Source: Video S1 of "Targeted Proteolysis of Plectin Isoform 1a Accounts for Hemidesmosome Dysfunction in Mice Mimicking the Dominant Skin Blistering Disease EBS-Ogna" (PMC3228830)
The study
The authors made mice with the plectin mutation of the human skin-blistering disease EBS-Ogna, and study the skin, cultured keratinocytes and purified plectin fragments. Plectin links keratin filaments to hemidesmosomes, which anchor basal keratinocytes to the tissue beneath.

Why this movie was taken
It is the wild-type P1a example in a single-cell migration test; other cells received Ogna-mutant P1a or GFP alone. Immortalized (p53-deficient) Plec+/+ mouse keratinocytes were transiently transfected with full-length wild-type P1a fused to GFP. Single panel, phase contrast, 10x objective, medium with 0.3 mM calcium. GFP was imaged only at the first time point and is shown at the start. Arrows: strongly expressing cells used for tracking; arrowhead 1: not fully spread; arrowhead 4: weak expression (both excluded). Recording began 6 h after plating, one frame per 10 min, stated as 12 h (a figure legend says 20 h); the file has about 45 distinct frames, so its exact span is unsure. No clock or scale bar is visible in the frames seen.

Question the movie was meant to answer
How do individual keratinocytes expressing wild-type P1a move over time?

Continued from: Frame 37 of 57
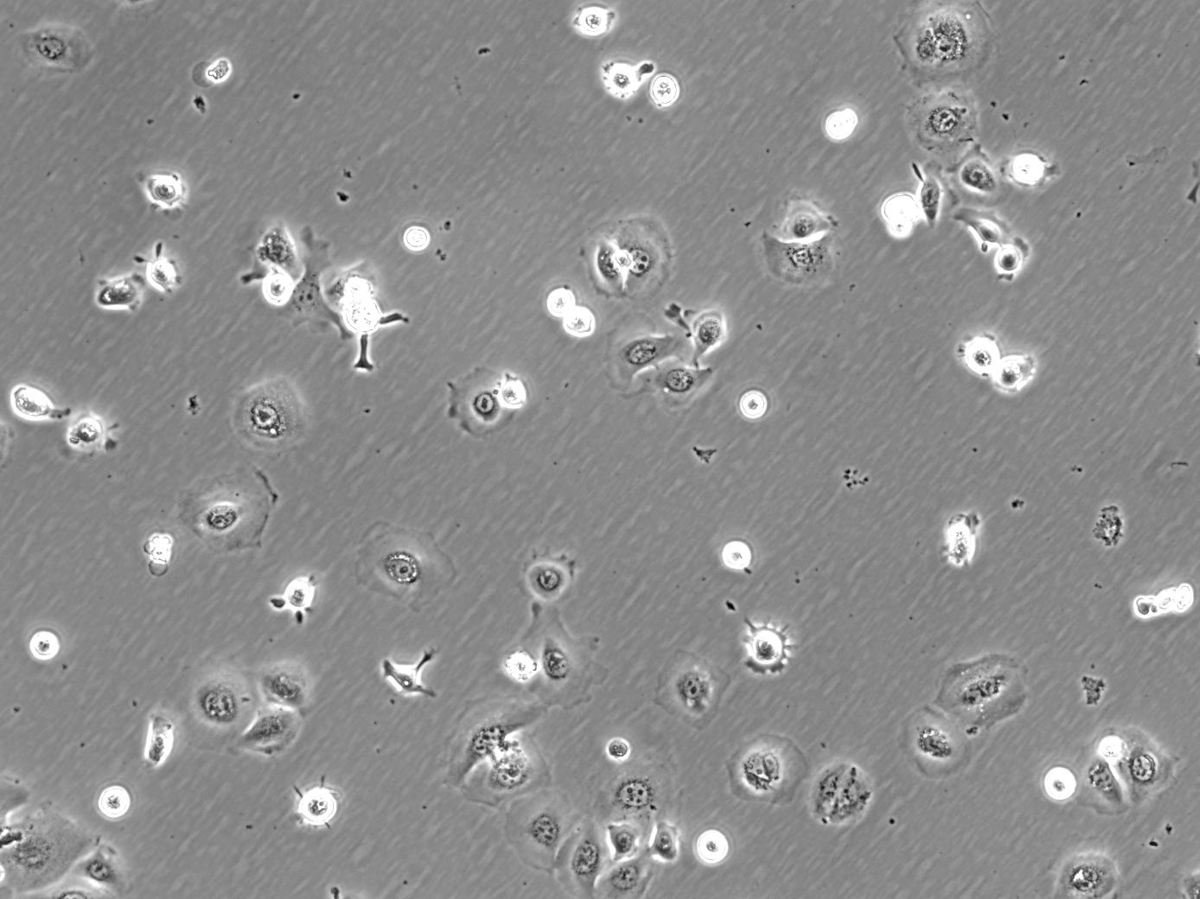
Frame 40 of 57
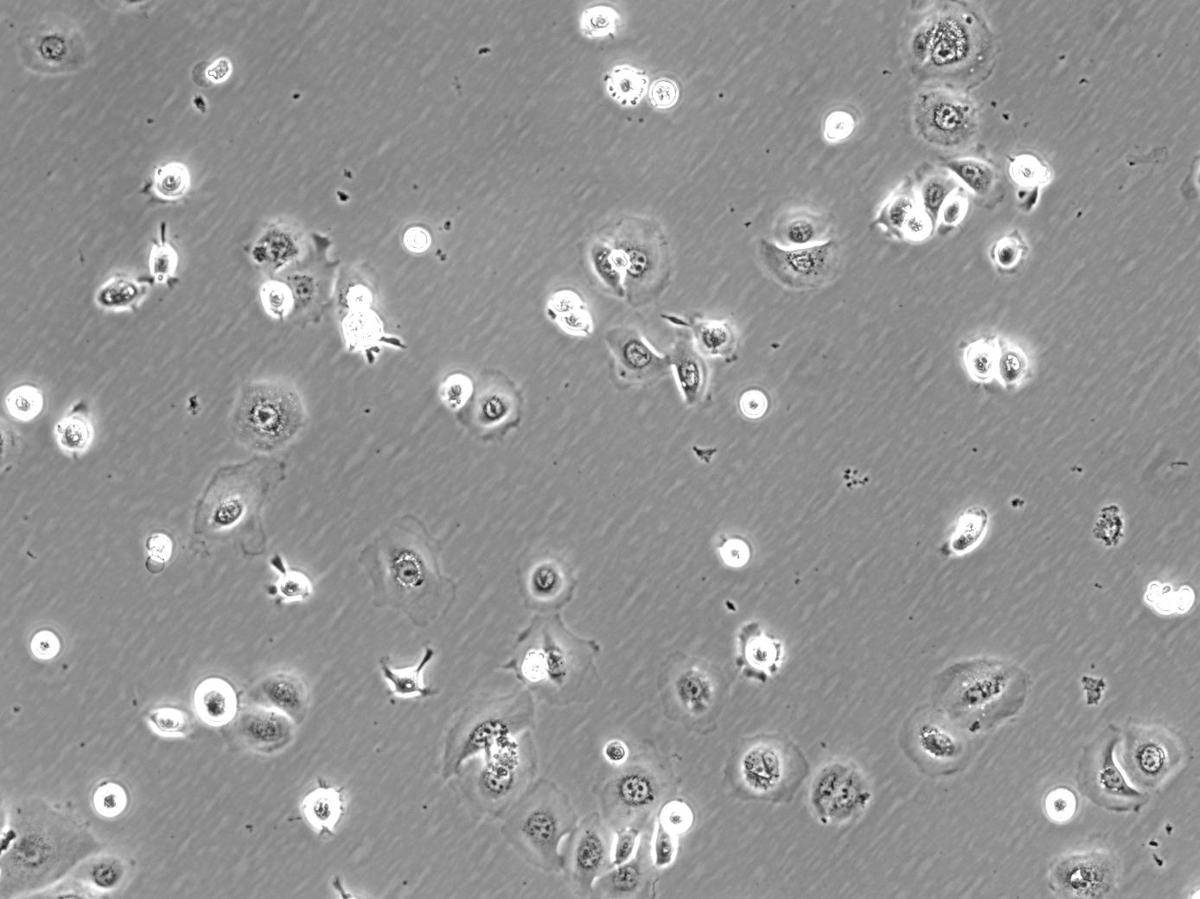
Adhesion turnover now separates brief probing from real displacement. The compact keratinocyte crawling around its flat host passes over the top of the host's margin and reaches the opposite side within 30 min. The host shifts only slightly, so the compact cell's own contacts form and release quickly. The former-chain cell does the reverse: its two long splay-ended processes are withdrawn and replaced by several short ones, while its body stays put, suggesting that these footholds do not bear traction for long.

Beside the recent daughters near the concave cell, the remaining flat member of that group becomes a large sphere within one 10-min step, probably entering mitosis, but has not divided.

In the upper-right cluster, the radial cell that rounded about an hour earlier changes from a bright two-lobed mass into a spread cell beside a still-round one, probably daughters re-attaching unequally. A nearby pair separates, one member apparently joining them. A round cell near the lower colony moves against it in one step and stays, probably a weakly attached cell captured by contact.

The arrowed P1a-GFP cells stay in place. The unlabelled repolarized cell and the dying cell's host redirect their lamellae with little nuclear shift; their earlier drift did not persist.

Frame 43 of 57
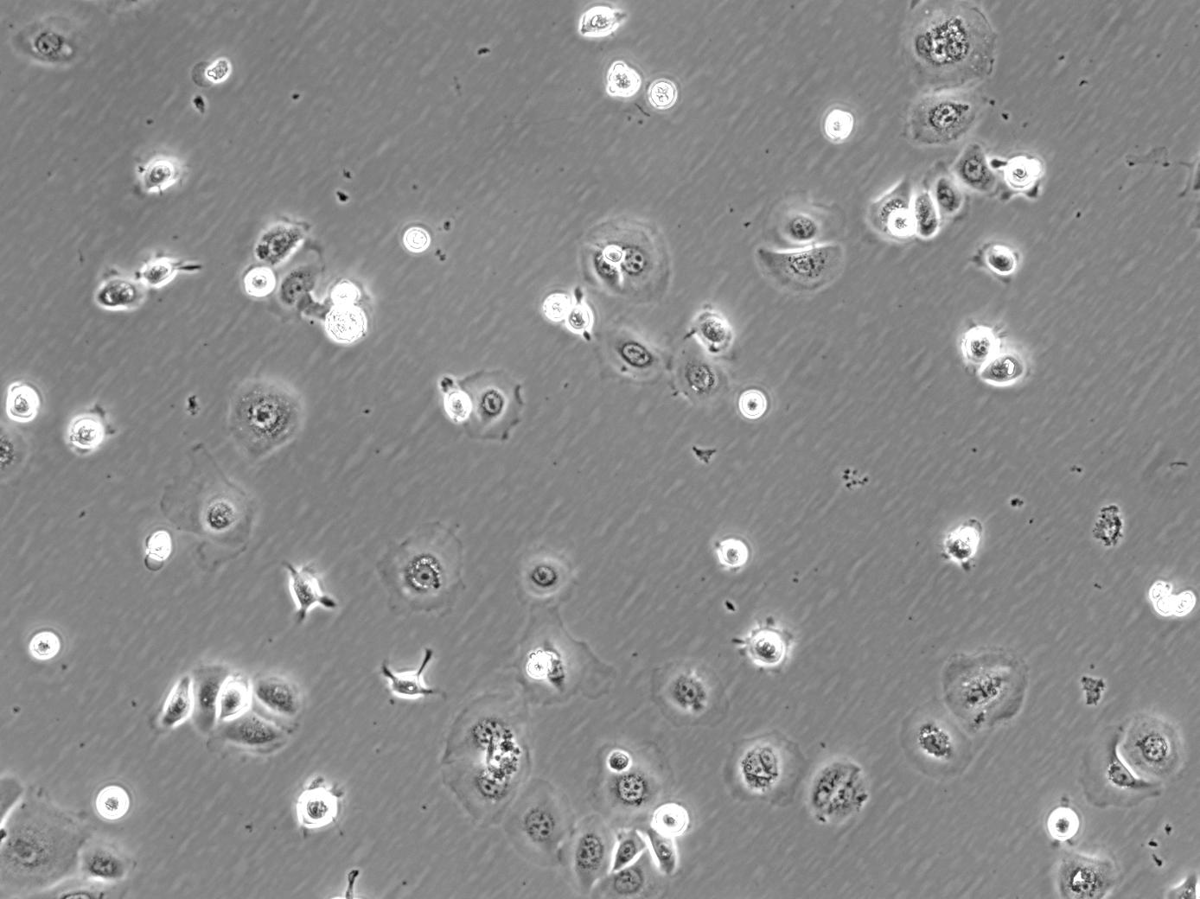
The large sphere in the group beside the concave cell was mitotic: it is still single after 10 min, two touching rounded cells by 20 min, and flattened daughters by 30 min. The small neighbour moves against the dividing cell and then elongates, leaving a five-cell group. Part of this culture's clustering therefore comes from daughters staying in contact, not only from migrating cells meeting.

Two isolated flat cells without detectable P1a-GFP show what sustained displacement requires. The dying cell's host, next to the large radial cell, swings its lamella from one side to another while its nucleus barely moves. The repolarized cell shifts its nucleus gradually in one direction by about half a nuclear width, probably because rear contacts release slowly. The arrowed P1a-GFP cells keep their broad, nearly fixed footprints.

Among the compact cells, one pivots on changing processes and gains little ground, while the concave cell, P1a-GFP-positive but excluded for poor spreading, holds two long processes almost unchanged, so persistent attachment need not produce traction that moves the body. The former-chain cell again extends splayed processes within 10 min, then shortens them. In the upper-right cluster, cells spread side by side.

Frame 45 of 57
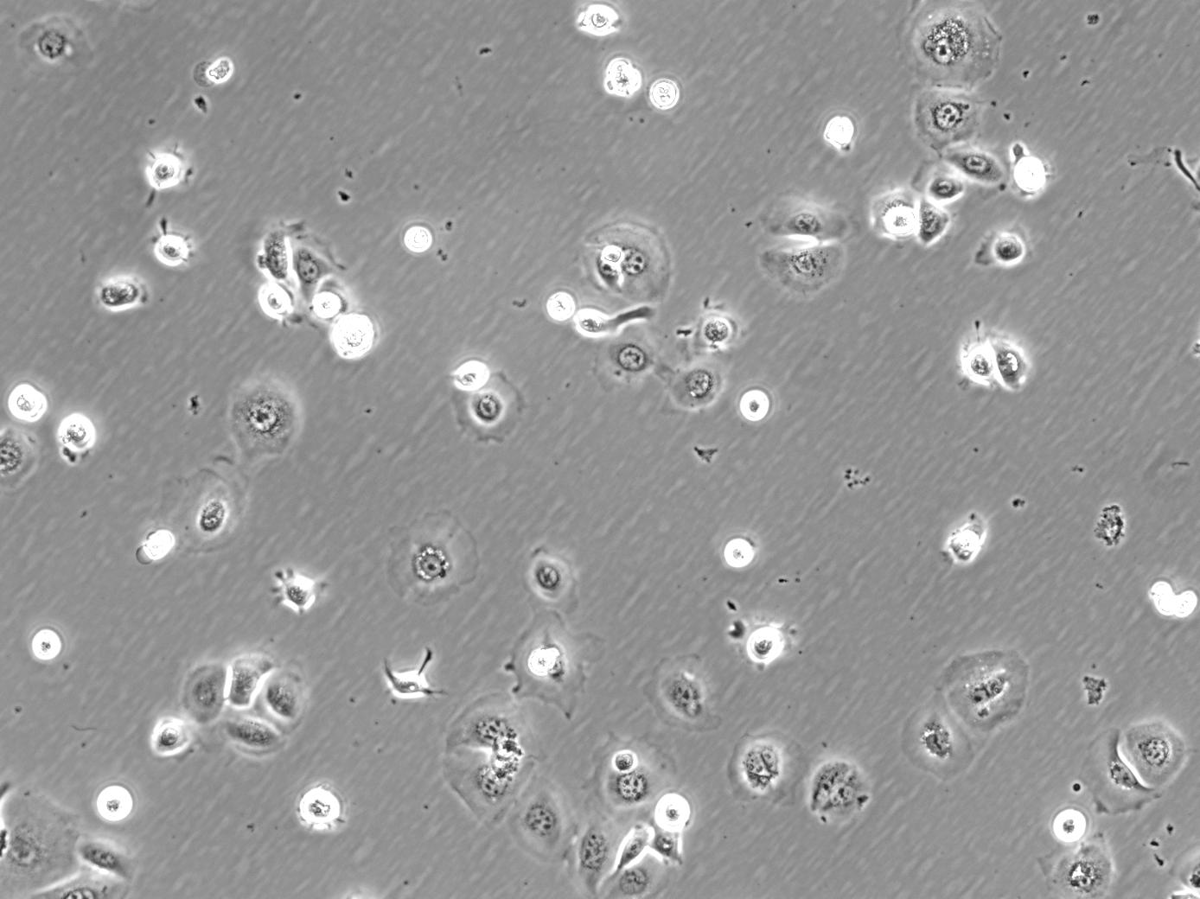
Cell–cell contacts in this culture are selective: flat keratinocytes stay together while compact ones come and go. In the five-cell group, the spindle-shaped neighbour lets go within 10 min and rounds up beside the lower flat cell, while a compact inner member flattens against its remaining partners. A two-cell pair likewise separates when its elongated member withdraws its long process and rounds. At 0.3 mM calcium, cadherin junctions are probably only partly built, so a contact may hold only when both cells are well spread.

The arrowed P1a-GFP host now looks binucleate because its compact passenger's nucleus lies beside its own, and it stays put. The compact cell below it first rounds, then sends out a long curved process within 10 min, showing how fast actin-based protrusion can restart. Another compact cell moves to a new side of its flat host, which barely shifts.

The dying cell's host, beside the large radial cell, narrows its lamella and reaches that neighbour, its nucleus nearly fixed. The repolarized, now isolated flat cell continues its slow drift, with a rounder margin; it had no detectable P1a-GFP.

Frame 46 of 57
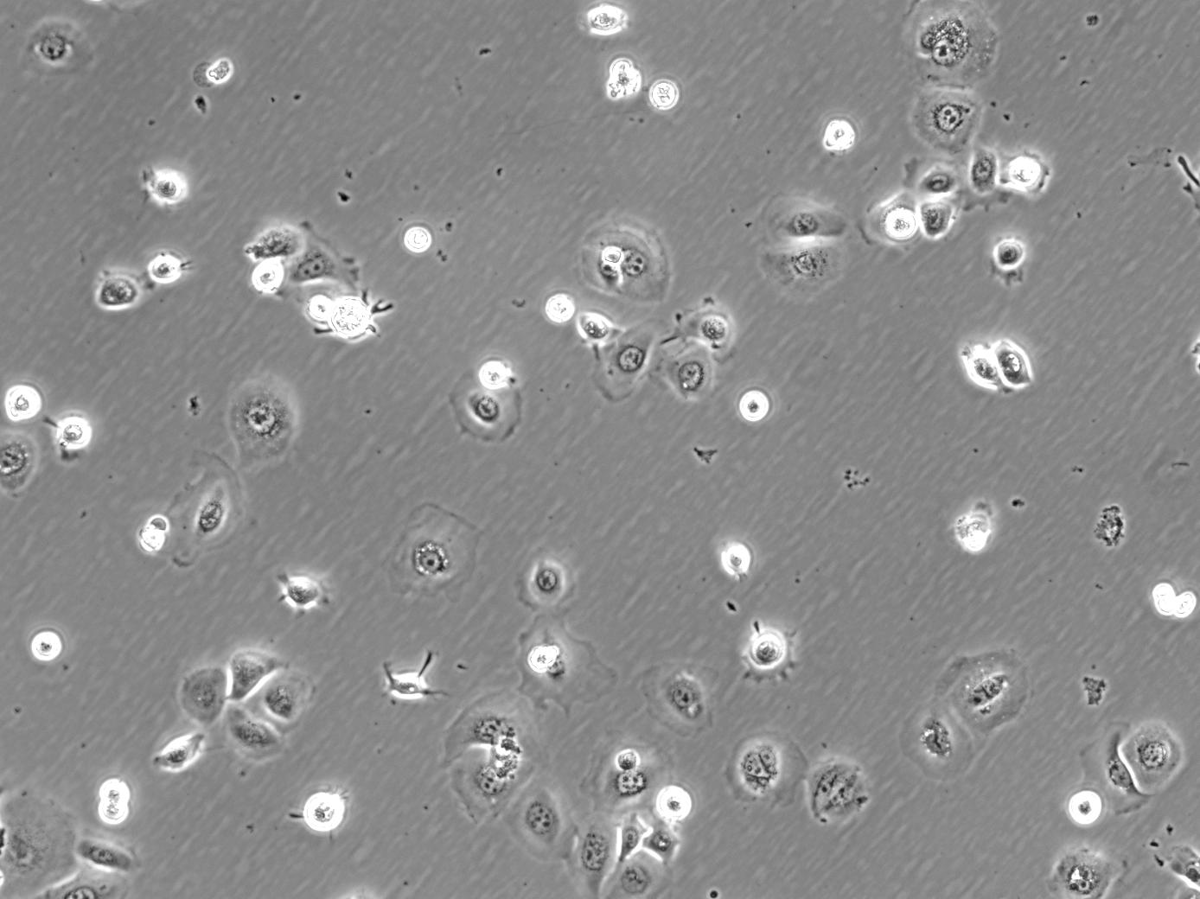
Rounded keratinocytes can restart protrusion without first flattening. At the lower end of the former chain, the large smooth sphere sends out several splayed processes within 10 min while its body stays round, so actin-driven extension is active before adhesion is strong enough to spread it. In the same cluster, an upper member turns from upright to nearly horizontal against its flat partner, suggesting that their contacts slide.

The spindle-shaped cell that rounded beside the five-cell group elongates again without regaining contact, so its rounding was not mitosis. By contrast, a small round cell to its lower left becomes two similar touching lobes, probably cytokinesis, though blebbing is possible.

Below the arrowed P1a-GFP host, the compact cell withdraws its long curved process as the flat cells beneath it broaden; the host does not respond. The lone arrowed cell and the compact cell that joined it remain pressed together along a broad border. The dying cell's host, beside the large radial cell, redirects and widens its lamella, its nucleus still nearly fixed.

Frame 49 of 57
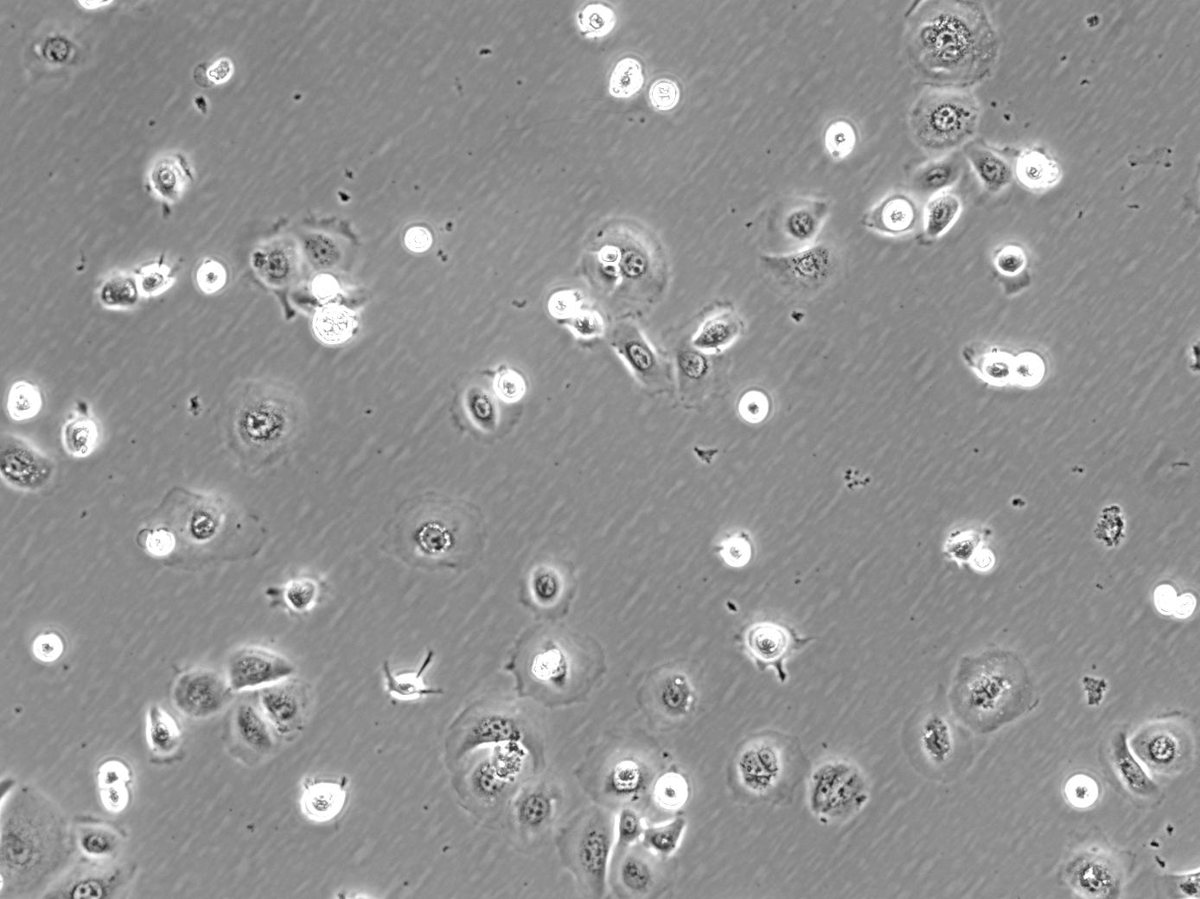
Contact release is now sorting the former chain by adhesion: its small round member rolls outward along a flat partner and detaches within about 20 min, staying spherical, while the two flat members spread ruffled lamellae and remain together. Beneath them, the large sphere withdraws its splayed processes, so that restart of protrusion never led to spreading.

The isolated flat cell, which had no detectable P1a-GFP, again shows effective migration. Its nucleus advances by more than half its width over 30 min toward the side where its lamella reached furthest, then sits nearer the centre, so the body probably follows traction at the front. The dying cell's host instead withdraws its lamella from the large radial cell and spreads elsewhere, barely moving its nucleus. The three arrowed P1a-GFP cells also stay spread and nearly still, but so do several unlabelled flat cells.

The spindle-shaped neighbour of the remaining four-cell group pivots upright without joining it. The two-lobed cell to its lower left has not re-spread after 30 min, unlike earlier daughters, which leaves cytokinesis less certain.

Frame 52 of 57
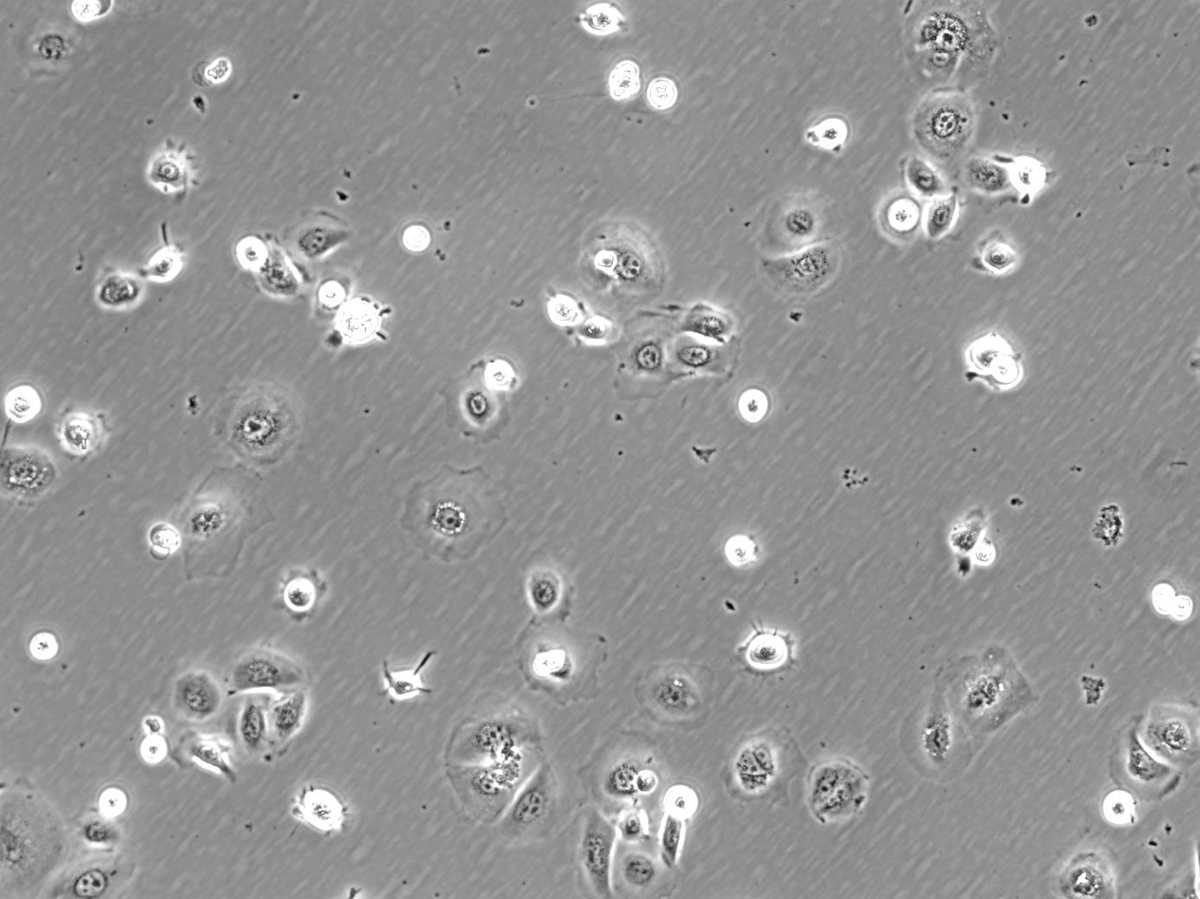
Spreading and contact formation now build one new island while the former chain comes apart. Next to the compact pair, an elongated keratinocyte spreads against two neighbours within about 20 min, and all three flatten with shared borders, consistent with contacts holding once partners are well spread. In the former chain, the two flat members separate from the round pair and then mostly from each other. The sphere that had detached touches a flat member again, so that release was not final. The large sphere extends short processes again but does not spread.

The two-lobed cell separates into two spheres, and one moves away carrying a small bud. This makes two cells more likely than a bleb, though both remain poorly attached. The nearby spindle cell turns repeatedly, then flattens just below the four-cell group.

The isolated flat cell's nucleus advances steadily by nearly its own width beneath a broad lamella, while the arrowed P1a-GFP cells keep their positions. The dying cell's host, beside its blebbing neighbour, instead swings its lamella around an almost fixed nucleus, so protrusion alone again fails to move the body.

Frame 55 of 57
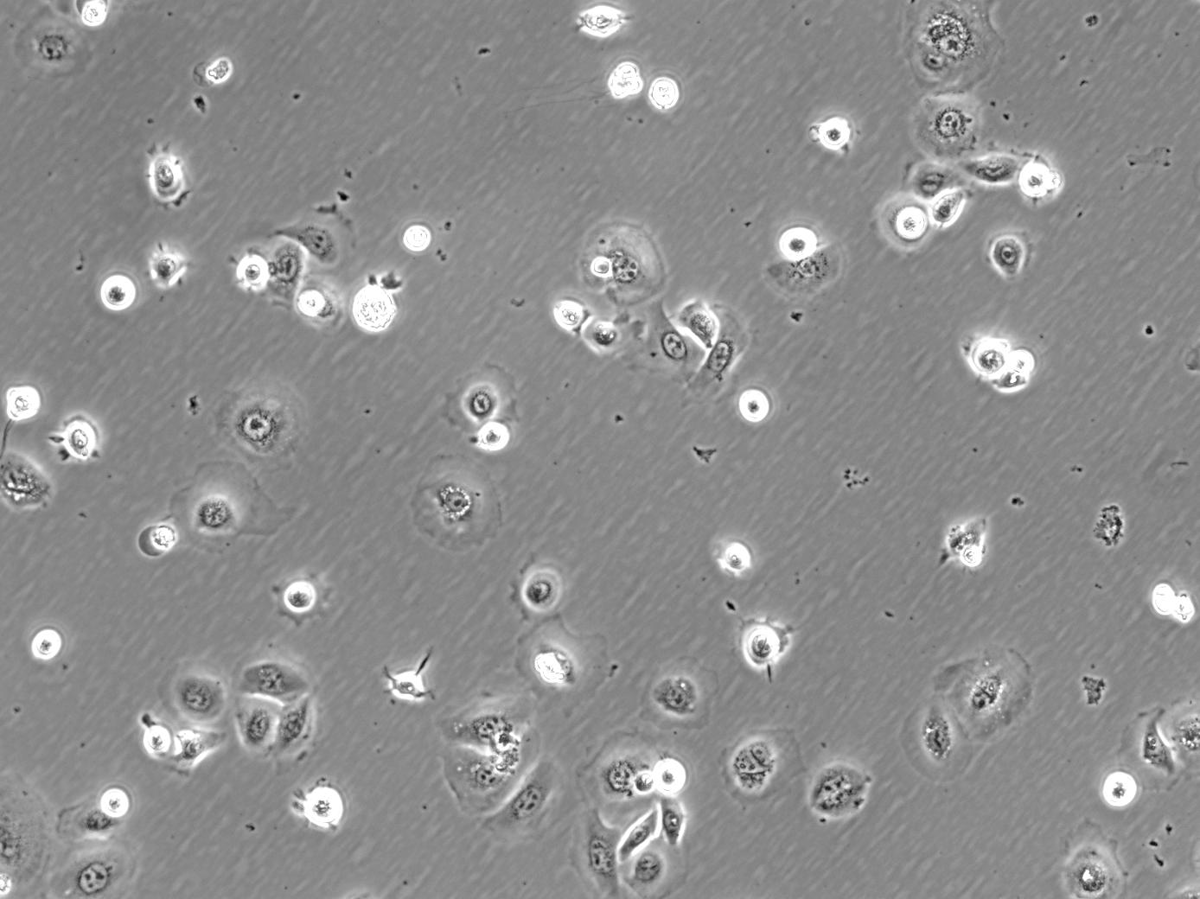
The keratinocytes are again dismantling adhesion in some cells while others move without losing contact. The upper member of the long-lasting touching flat pair becomes a sphere between the last two frames, within about 10 min, probably entering mitosis. It is the unlabelled newcomer; its arrowed P1a-GFP partner stays flat, so one neighbour's rounding does not detach the other. A cell at the left rounds in the same 10-min step and parts from its spiky partner; mitosis or loss of attachment could explain it.

In the new three-cell island, the members turn from lying side-to-side to nearly upright within one 10-min step yet stay joined, so their contacts appear to tolerate rearrangement. The former chain's flat members regroup with a small round cell, and the large sphere separates, so the chain's breakup is still reversible.

The compact cell circles from its flat host's upper side to below it over 30 min, the host barely shifting. The isolated flat cell's nucleus advances about half its width, then stalls; the dying cell's host redirects its lamella with little displacement.

